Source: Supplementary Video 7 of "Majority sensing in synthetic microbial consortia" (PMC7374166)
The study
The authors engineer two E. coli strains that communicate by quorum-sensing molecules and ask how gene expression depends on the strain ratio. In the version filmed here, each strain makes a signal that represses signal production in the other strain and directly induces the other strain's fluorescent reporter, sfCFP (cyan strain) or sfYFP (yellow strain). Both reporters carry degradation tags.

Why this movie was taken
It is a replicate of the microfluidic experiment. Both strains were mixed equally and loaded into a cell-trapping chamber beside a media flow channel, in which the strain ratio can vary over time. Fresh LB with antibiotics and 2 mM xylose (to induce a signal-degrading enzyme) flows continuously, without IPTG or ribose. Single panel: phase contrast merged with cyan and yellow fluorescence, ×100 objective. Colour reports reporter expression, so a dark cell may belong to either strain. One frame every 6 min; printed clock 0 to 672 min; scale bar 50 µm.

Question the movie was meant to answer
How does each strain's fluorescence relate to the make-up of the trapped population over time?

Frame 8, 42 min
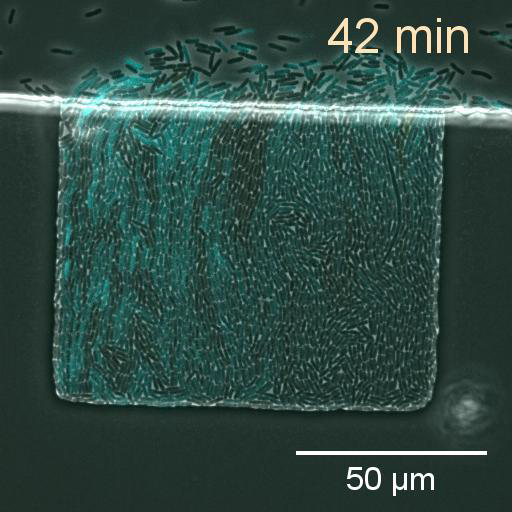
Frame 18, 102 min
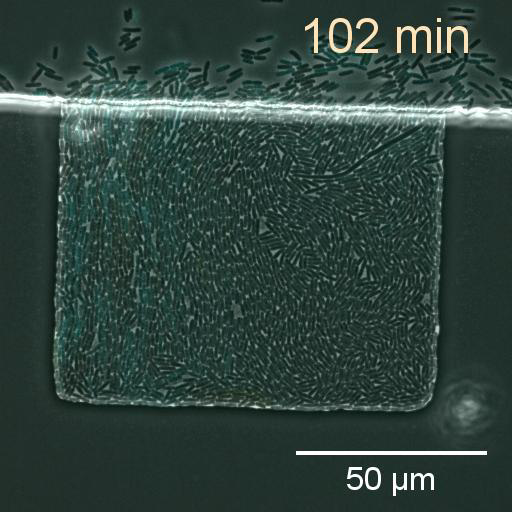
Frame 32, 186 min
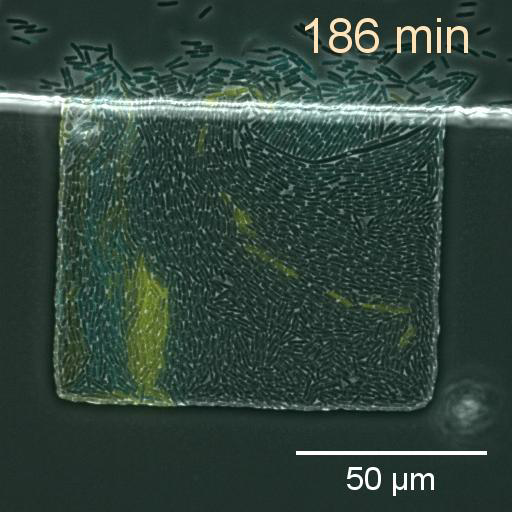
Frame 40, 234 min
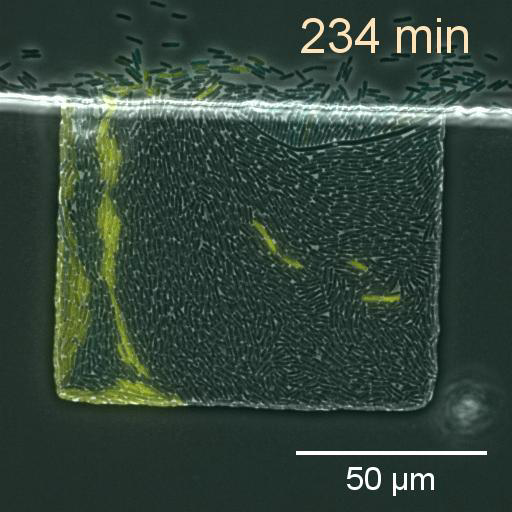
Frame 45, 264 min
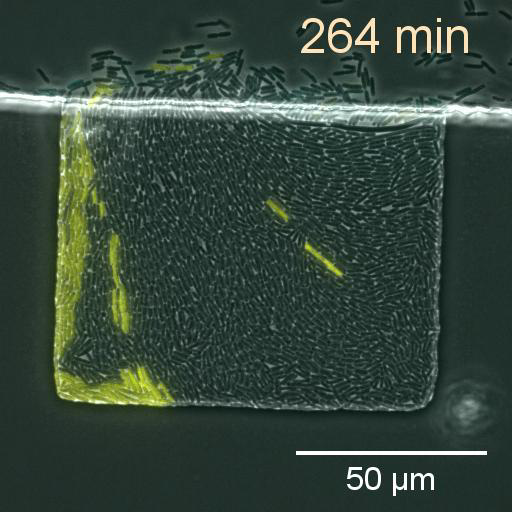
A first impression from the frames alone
SfCFP appears to recover before its final collapse, while sfYFP is rising next to it. Seen: sfCFP on the mixed side is very dim at about 114-132 min, but looks more distinct at about 168-192 min. A second faint patch is evident near the mouth from about 150 min. Both overlap with brightening sfYFP next to them. Known: pure mutual repression with tagged reporters predicts that sfCFP only declines once the cyan strain dominates. Inference: the decline may be non-monotonic, with a partial local revival of yellow-strain signalling before the circuit tips for good, or a transient in which both signals are made. The notes describe only persistence. A change in display scaling is the main alternative.

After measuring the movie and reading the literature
Fading cyan bacteria brighten again beside yellow-strain cells
In one trap shared by two signalling bacterial strains, fading cyan files brightened again for about an hour next to yellow-strain cells and then switched off; the cause was not tested, and none of three other movies showed the whole pattern.

What could not be tested comes first: no single cell was followed, because optical flow failed; signals were not measured; and raw channels are not available. The claim rests on one event in one movie, and 0 of 3 other movies show the full pattern.

In this trap the cyan strain lights up when it senses the yellow strain's signal, so as cyan-strain cells take over, cyan light should fade. The first reader saw it recover first, and suspected a display effect.

A local recovery is there. With colours separated, cyan in the closed-end files of the mixed side falls until 138 min, rises by 162 min, holds to about 180 min and is nearly gone by 222 min. The upper 10% level goes 28.7, 35.6, 23.9, against about 19 for dark cells. Bootstrap intervals at trough and peak do not overlap. Side cell-free areas, dark cells and phase do not rise with it, and yellow does not leak into the measure.

A rise in a fixed box is not enough, because files move, and an earlier bump of similar size appears higher up. Sampling along outward growth paths helps: all 9 paths starting 25-60 px from the closed wall rise, while 0 of 6 starting further out rise by 3 units. Carried or sorted files remain the main rival.

The mouth patch is separate. It begins near 110 min and peaks at 132 min.

The cause is inferred. The cyan files lie between a wall zone where cyan cells are replaced by cells that later turn yellow, and a growing yellow pocket. More local senders could re-induce cyan until the cyan majority's signal represses them. A toy model gives this in 1153 of 5071 switching cases with a growing local yellow fraction and in none otherwise. That shows sufficiency only. Against a ratio-only reading, cyan falls while the pocket is still growing.

Other movies give modest support. Video 2 has an interface rebound without yellow rising. Video 8 is equivocal. Video 6 has none.

Supplementary Fig. 9 plots this movie as a shoulder from about 110 to 180 min. The text read does not mention it. Distance and neighbourhood effects on receivers are known, and two close papers could not be opened. I judge it a real but small, single new case of a known kind.

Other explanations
1) Brighter files carried in, or sorting of dim and bright cyan cells: about 25%. For: earlier band bumps of similar size, carried files in Video 8, failed flow tracking, band-wide path sampling. Against: cells flow outward, the rows nearest the closed wall were no brighter at f24 (90th percentile 29.0), and all 9 paths from 25-60 px rise.
2) Slower growth (less dilution) or signal accumulating at the closed end: about 12%. Cyan-cell growth was not measured. Against: the yellow pocket advances at a rate equal to a 33 min doubling, and cyan collapses in the same place soon after.
3) Display scaling, lamp or focus: about 3%. Against: side cell-free areas, dark cells and phase do not rise with it; the authors' whole-trap trace pauses at the same time.
4) YFP bleed into CFP: about 2%. Against: strong yellow lowers C.

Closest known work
Nearest opened: PMC7374166 (source; same circuit and movie). It shows reporter control by whole-trap strain ratio and plots the shoulder. Left as new: where the pause comes from, namely a local rise in closed-end cyan files beside yellow-strain cells (1 event).
PMC7228966 (opened at passages): receiver expression falls with distance from sender E. coli; separated chambers, no strain-ratio switch.
PMC8055654 (opened at passages): response depends on the local neighbourhood of signal producers; absorbing systems, no mutual repression or rebound reported in the passages read.
PMC4726700 (opened at passages): single-cell AHL senders and receivers; no co-repression in the passages read.
PMC8489724 (opened at passages): modelling of strain fractions and columns in traps.
PMC7290156 (abstract only): toggle-switch patterning in gradients.
Not available to open: PMC5509548 (bistability and oscillations in co-repressive consortia) and PMC6754295 (strain dynamics in microfluidic traps), checks. A precedent there cannot be excluded.

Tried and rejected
Dense optical flow for lineage tracking (unreliable). Whole-trap mean cyan (21.60 at f25 to 21.95 at f28): too small alone. Fixed-band rise as sole evidence: rejected, since earlier bumps of similar size occur. Mouth patch as the same event: rejected on timing; channel cells also keep slight cyan in Videos 6 and 8. Video 8 band bumps as replicate rebounds: rejected, mostly carried files.

